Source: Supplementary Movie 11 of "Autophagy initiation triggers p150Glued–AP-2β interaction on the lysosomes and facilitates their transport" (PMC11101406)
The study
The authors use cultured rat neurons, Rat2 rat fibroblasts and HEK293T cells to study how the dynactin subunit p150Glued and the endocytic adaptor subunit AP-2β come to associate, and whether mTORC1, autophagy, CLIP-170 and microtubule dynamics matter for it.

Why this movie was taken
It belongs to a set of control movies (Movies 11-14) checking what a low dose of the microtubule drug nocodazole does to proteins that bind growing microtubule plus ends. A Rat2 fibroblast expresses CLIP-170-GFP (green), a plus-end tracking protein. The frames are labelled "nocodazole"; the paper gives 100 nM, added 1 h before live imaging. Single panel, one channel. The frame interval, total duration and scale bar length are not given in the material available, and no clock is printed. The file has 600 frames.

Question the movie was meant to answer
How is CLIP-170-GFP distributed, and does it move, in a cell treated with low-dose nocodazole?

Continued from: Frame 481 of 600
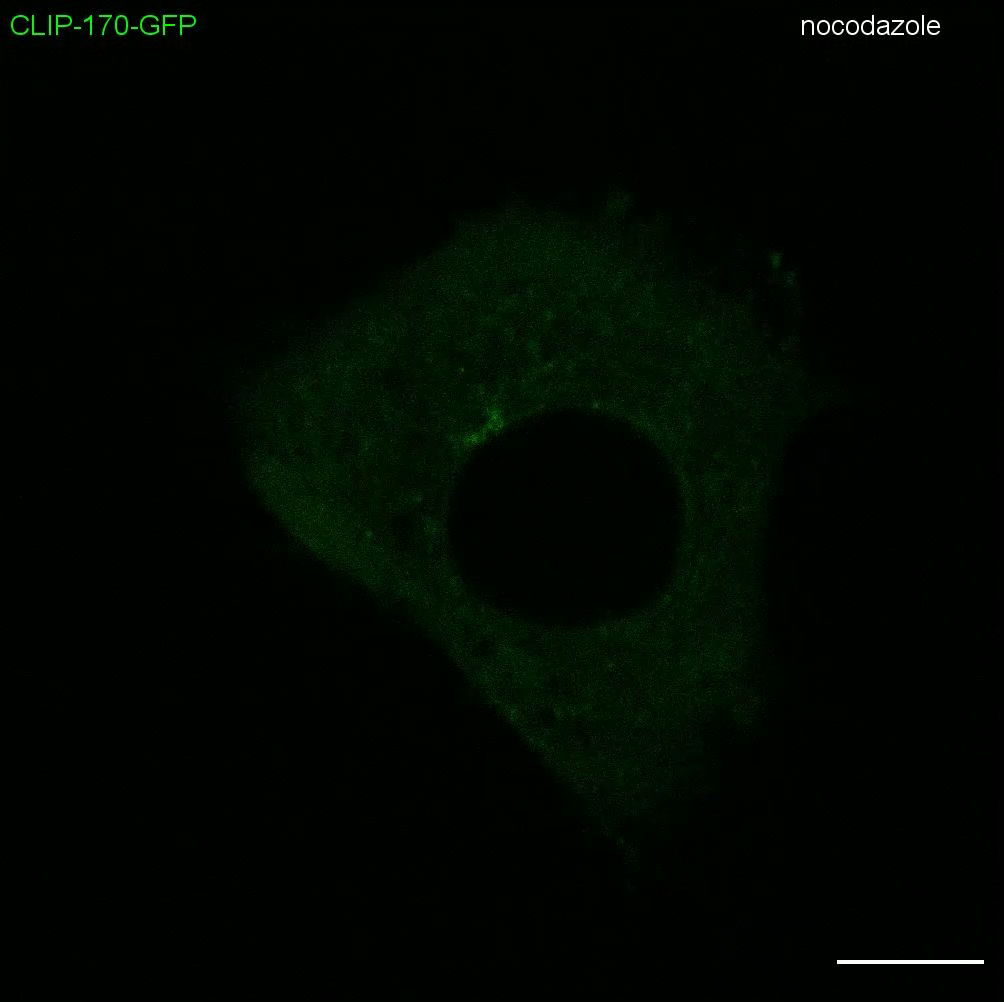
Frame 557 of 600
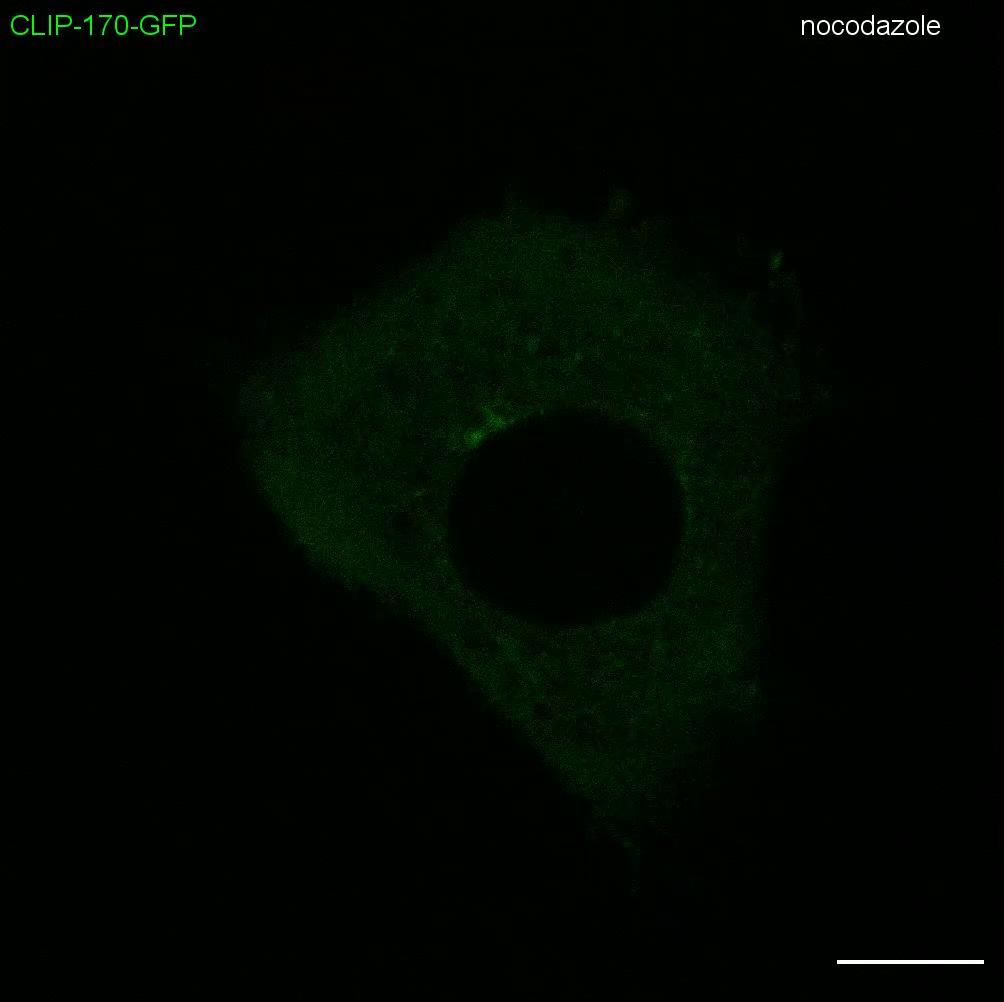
CLIP-170 is still held at the juxtanuclear focus, which goes through another reversible change of shape. Its bump into the cytoplasm grows taller early on and thins into a spike. Near the middle of the interval a separate spot stands just beyond the focus beside that spike for about a dozen frames, stays where it is and fades; a second thin spike rises late and shortens again. The focus also breaks into grains along the nuclear rim and ends with a brighter spot at one end and a short arm at the other. Spikes that rise and recede without sending anything onward look like abortive growth from an organizing centre, though a rearranging organelle could do the same.

The small spot just outside the focus, until now among the most stable sites, fades abruptly at the end. A paused end that lost its CLIP-170, or a small organelle or aggregate that left the focal plane, would both look like this. A few puncta appear near the opposite nuclear rim late and are gone by the last view, so turnover continues elsewhere. In the outlying region, one spot persists while its neighbour fades.

The margin beside the nucleus bulges slightly again, and a second small projection appears near the earlier protrusion, with no row of CLIP-170 tips leading either.

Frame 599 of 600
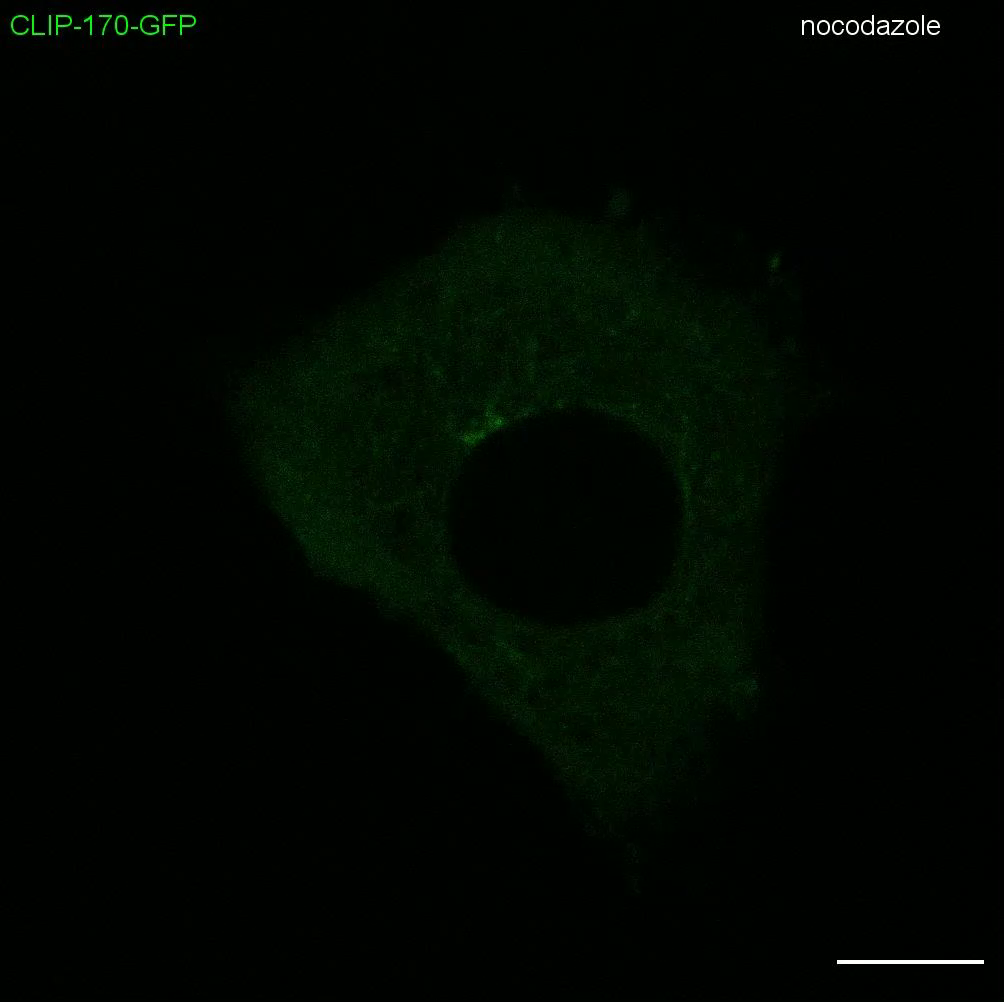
CLIP-170 ends the movie as it began, mostly soluble with one anchored focus beside the nucleus. The focus raises its short arm into the cytoplasm through the middle of this interval, then settles into a granular band along the nuclear rim, and no comet visibly leaves it. Short, poorly elongating microtubule ends near an organizing centre remain my preferred reading, with a CLIP-170-bearing organelle still possible.

Brief puncta appear on the far nuclear rim and in nearby cytoplasm and are soon lost, so scattered sites still turn over. A faint streak marks the earlier second site between the nucleus and the long margin. The outlying spot persists, though slightly dimmer by the end. The margin bulge sharpens into a corner without tips leading it, probably through actin.

Across the movie, CLIP-170 binds and leaves local sites but hardly travels: under 2% of the puncta that could be followed end more than about a tenth of the scale bar from where they started. In the paper's companion DMSO-treated cell, about 38% do, as short comets. The contrast fits plus-end growth suppressed by nocodazole, although it rests on one field per condition and assumes the same frame interval.

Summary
CLIP-170 normally cycles between a soluble pool and growing microtubule tips, so its comets report growth. In this fibroblast, treated with nocodazole before imaging, the soluble pool dominates from frame 1 to frame 599, with one focus anchored beside the nucleus and scattered puncta. The focus changes shape reversibly: flattened and then spread by frame 101, a short-spiked tuft at 329, a granular rim band at 481 and again at 599. Its spikes rise and recede (for example around 516-554) but do not become travelling comets. This suits CLIP-170 exchanging on short, poorly elongating ends near an organizing centre, though a CLIP-170-bearing organelle is possible.

Most scattered sites appear and vanish almost in place, typically within 15-20 frames, while a few last for hundreds: a small spot just outside the focus shows, with brief gaps, from about frame 41 to 551, and a site between the nucleus and the long margin blinks on and off from about 206. Puncta fall in number mainly during the first 100 frames, when the nuclear cross-section widens and its haze drops, so a focal shift probably explains much of that loss. The soluble pool dims by about a quarter over the movie, probably by bleaching. Meanwhile the cell edge keeps remodelling, becoming lobed by 405, smoother by 481 and cornered by 599.

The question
CLIP-170-GFP is mostly diffuse and largely excluded from the nucleus, with a persistent juxtanuclear focus and small puncta (frames 1, 101, 329, 481 and 599). Its distribution changes because puncta come and go and the focus rearranges, but it hardly moves. Of 678 puncta outside the focus followed for at least eight frames, 1.5% end more than about a tenth of the scale bar from their start, and I saw no outward comet stream. In the paper's companion CLIP-170-GFP cell in DMSO, short comets run through the cytoplasm and along the edges, and 38% of followed puncta pass that distance; that share falls late in the control too, so the early frames carry the strongest contrast. Speeds cannot be given without the frame interval.

The result fits suppressed plus-end growth, as in U2OS cells, where 100 nM nocodazole cut EB1 comet travel from about 14 to 1 µm and raised pausing (PMC8657032). One field per condition, presumably at the same interval, cannot show how general the effect is, and overexpressed CLIP-170 could also enlarge the soluble pool.

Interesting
First, the juxtanuclear focus outlasts most other sites and repeatedly changes shape. It could be continued nucleation at the centrosome or Golgi with abortive growth, or CLIP-170 on membrane. A condensate is a third option: overexpressed CLIP-170 forms membrane-free patches that do not need microtubules, but a C-terminal tag prevented them (PMC8664194), so this is less likely if GFP sits at that end. I am confident the focus persists, but only moderately confident that it involves microtubules. Imaging with pericentrin, Golgi and EB3 markers, photobleaching the focus, and washing out the drug to see whether comets emerge there would separate these.

Second, some CLIP-170 sites are far too long-lived and immobile for growing tips. The spot just outside the focus lies in a dark, vesicle-like gap. Others lie in the thin region beyond one corner of the cell (frames 101 to 599), where one brightens until about 511 while its neighbour fades. They could be stalled ends, organelle- or adhesion-linked sites, or aggregates. Confidence in any identity is low; tubulin, membrane and paxillin labelling plus photobleaching would help.

Third, the margin beside the nucleus reshapes without visible comets leading it, so actin may remodel it independently of tip growth. Confidence is moderate, since faint tips could be missed. LifeAct with a microtubule marker, and Arp2/3 or myosin inhibition, would test this.

